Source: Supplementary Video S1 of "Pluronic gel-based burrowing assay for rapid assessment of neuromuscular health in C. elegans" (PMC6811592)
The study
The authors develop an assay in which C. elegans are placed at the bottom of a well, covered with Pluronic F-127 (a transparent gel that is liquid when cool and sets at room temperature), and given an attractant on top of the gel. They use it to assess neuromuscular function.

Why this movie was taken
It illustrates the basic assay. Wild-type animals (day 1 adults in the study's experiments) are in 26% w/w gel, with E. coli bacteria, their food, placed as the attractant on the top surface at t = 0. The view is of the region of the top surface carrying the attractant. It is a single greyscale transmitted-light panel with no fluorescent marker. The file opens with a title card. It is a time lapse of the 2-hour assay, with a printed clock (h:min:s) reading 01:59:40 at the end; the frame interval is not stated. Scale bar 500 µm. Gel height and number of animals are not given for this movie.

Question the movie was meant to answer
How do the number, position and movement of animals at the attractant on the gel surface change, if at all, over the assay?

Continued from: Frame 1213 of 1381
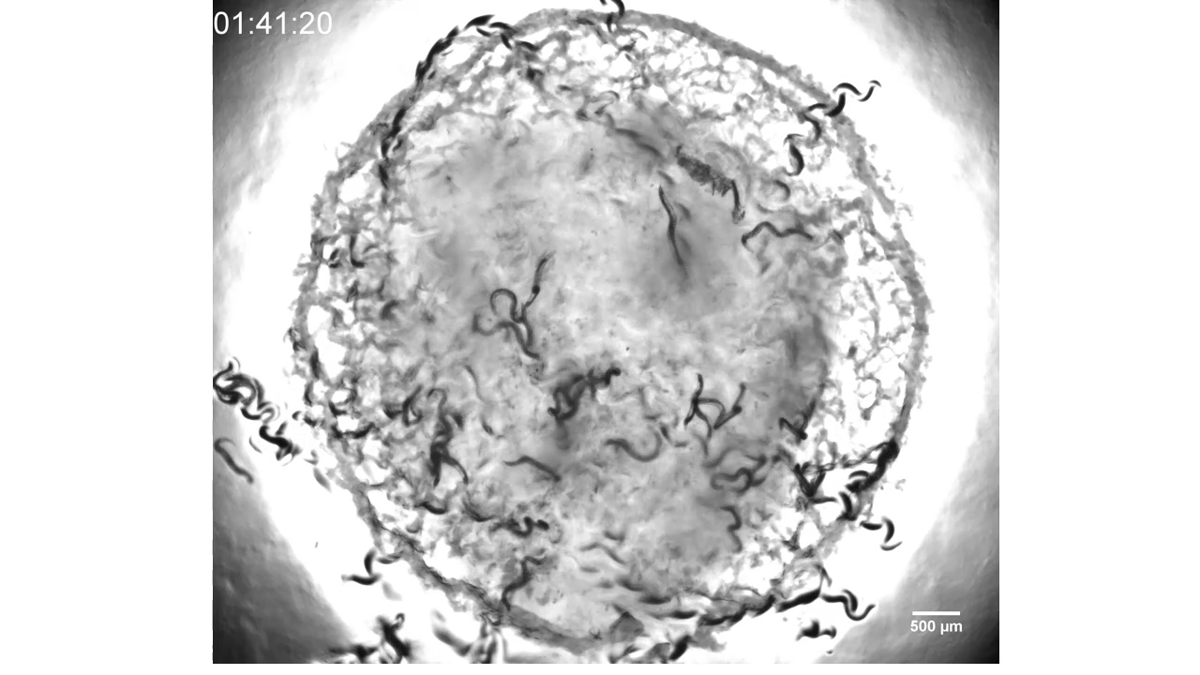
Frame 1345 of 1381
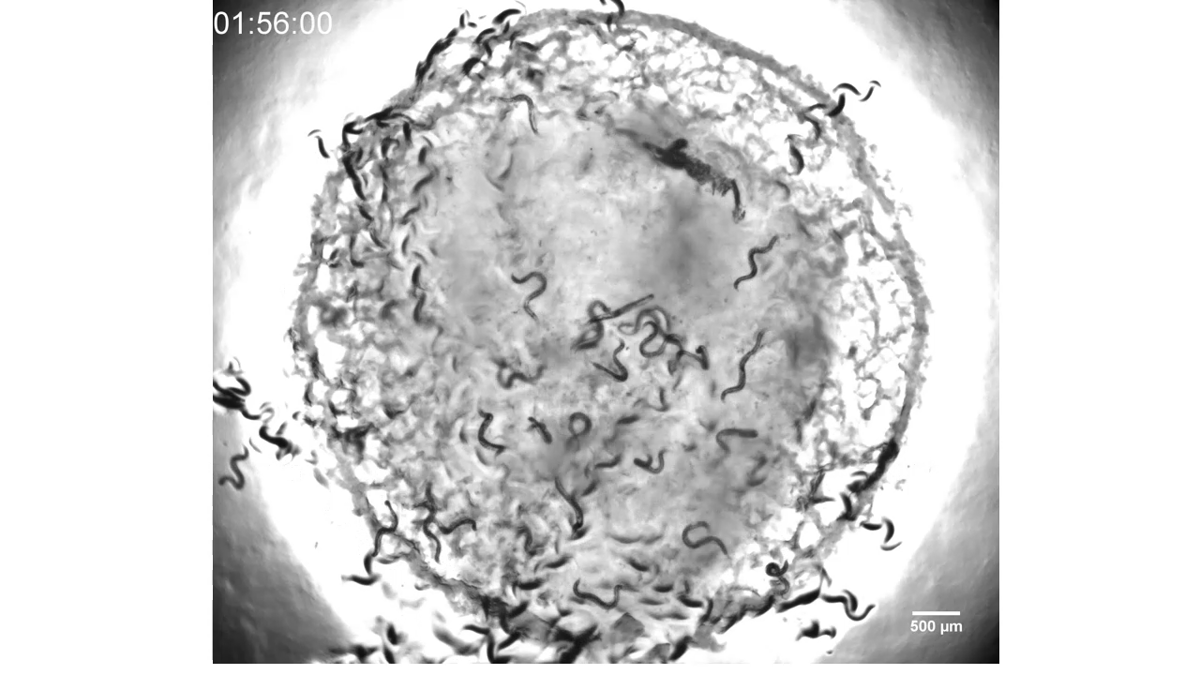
The worms keep swimming and roaming in the softened centre, where roughly 15–20 distinct bodies are still visible, so numbers there look steady rather than rising. Contacts remain brief: several worms line up from the grainy clump around the old pool at 1:46:20, separate by 1:48:40, and five or six tangle near the centre at 1:56:00. One animal right of centre probably stays nearby from 1:48:40 onward, changing posture, so dwelling and roaming coexist.

Very few worms can rework a large stretch of the edge. One, or perhaps two together, reach the upper-left strands at 1:49:40, push out past the rim at 1:50:00, loop round and are heading back into the food by 1:51:00. They leave a dense mesh of wavy dark dashes that hardly changes afterwards, so it is a set of burrows rather than a crowd. The right-hand strands stay intact.

The dark shapes outside the upper-right and lower-right rim have likewise kept their form for nearly 15 minutes and are probably grooves. Beyond the left rim, however, a live worm remains: it lies almost still until about 1:51:00, then curls and shifts toward the field's edge. Being off the food for this long, it shows that arrival is not always final.

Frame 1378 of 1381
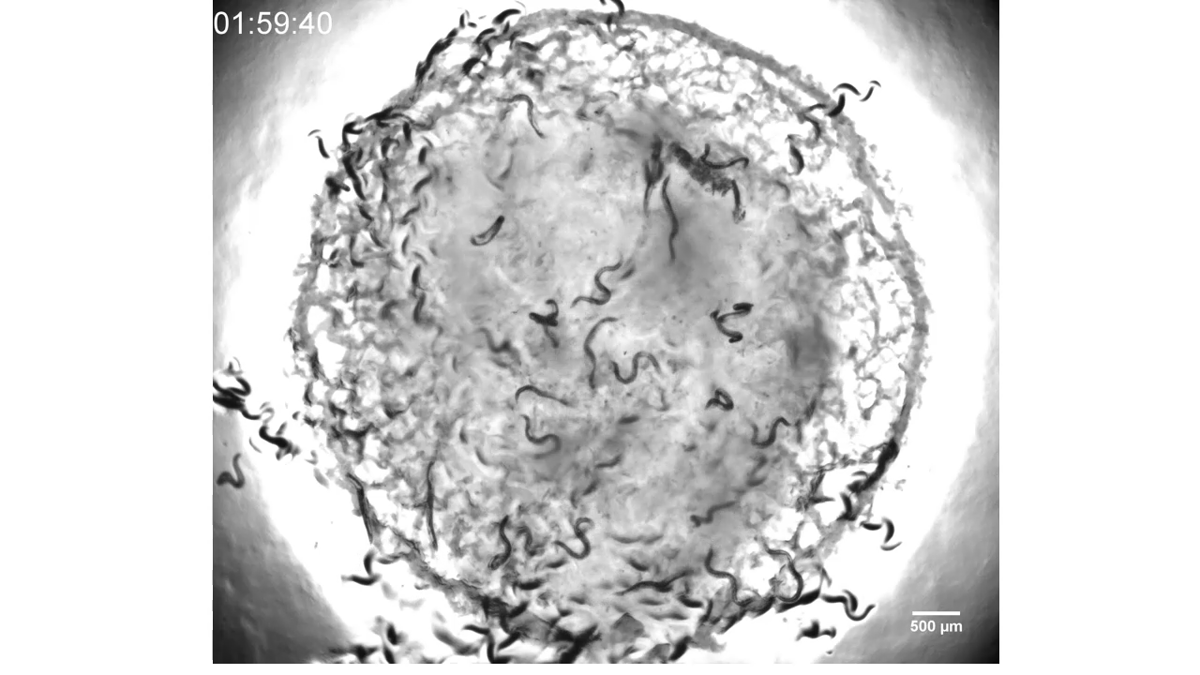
The worms end the two hours still active at the food, with about 20 distinct bodies in the softened centre and no clear net gain in this interval. Their central tangle loosens by 1:57:20, tightens again by 1:59:00 and has mostly opened by 1:59:40, so muscles still pull them apart within a minute. Two compact, dark body pieces right of centre stay close together from 1:57:20, perhaps worms folded tightly or partly vertical in firmer gel. The straighter animal below them holds its place until 1:58:20, then is no longer there. Another extends from the grainy clump by 1:57:20, and others join it by 1:59:40, possibly drawn to dense bacteria.

Most marks at the rim stay fixed, fitting grooves, but one beyond the left rim changes shape, so a live worm is probably there.

Over the assay, worms went from none visible to a sustained, mobile population, showing effective burrowing; without a no-food control, attraction remains an inference.

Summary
*C. elegans* burrows by sending muscle-driven bends along a pressurised body, which probably makes the stiff Pluronic gel yield around it. Reaching food also requires sensing and motivation. No worm was recognisable at the *E. coli* at 4:00; wavering shadows in the first ten minutes suggested animals below. The first body sharpened between 19:40 and 20:20, a second at 27:40 and a third near 31:40, each within about a minute. About seven or eight were visible at 43:00 and 18–20 at 1:05:40. Early arrivals often bent around a fixed end for minutes, probably where firmer gel held part of the body. Their bending stirred the bacterial network into swirls, then a round pool by 46:00, whose boundary was mostly gone by 48:00. Worms then moved more freely, forming tangles that usually dispersed within minutes. Later, some made trips to the rim and back, and a few left. Passing worms left wavy marks in the firmer gel that kept their shape, so marks accumulated around the rim while roughly 15–20 distinct bodies kept moving in the softened centre. Feeding itself was never resolved.

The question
The movie answers this largely. Number: visible worms rise from none (4:00) to one (25:00), about seven or eight (43:00) and 18–20 (1:05:40). Moving bodies reach roughly 20–25 around 1:25:00, then level off near 20; fixed grooves must be excluded, and changing depth makes all counts approximate. Position: worms first appear at scattered sites, then mostly occupy the stirred centre; from about 1:16:00 more visit the rim or cross it. Movement: early tethered bending gives way to roaming, with some animals staying local, and activity persists to the end. Several individual departures are visible, one before 1:05:00 and two across the left rim at 1:36:20–1:41:20, and others turn back to the food. The fraction that climbed, the overall departure rate and attraction cannot be established without starting numbers, full tracking and a no-food control.

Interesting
1. Worms seem to soften their own habitat: stirred zones expand and merge, and tethered animals give way to travelling ones. Muscle work may fluidise gel diluted by the bacterial suspension. Stirring is clear, but the mechanical cause is moderately sure. Tracer beads and local rheology, with paralysed worms and buffer without bacteria as controls, would test it.

2. Burrows outlast their makers. Wavy marks form behind moving worms (55:00–55:20, 1:34:40–1:35:20, 1:49:40–1:51:00) and then stay fixed for many minutes, so a still image would overcount animals. That they are tracks is well supported; that they are open channels, and that others reuse them, as bodies radiating from one point at 1:12:00 might suggest, is speculative. Depth-resolved imaging of individually labelled worms could test whether followers enter old tracks and climb faster, which would make arrivals non-independent.

3. Worms repeatedly form tangles that disperse within minutes. These could be chance encounters in fluid food or brief attraction to bacteria or each other; I favour encounters, with low to moderate confidence. Comparing contact durations with simulated random movement, at several worm densities and in *npr-1* mutants, which aggregate on food in other work, would help.

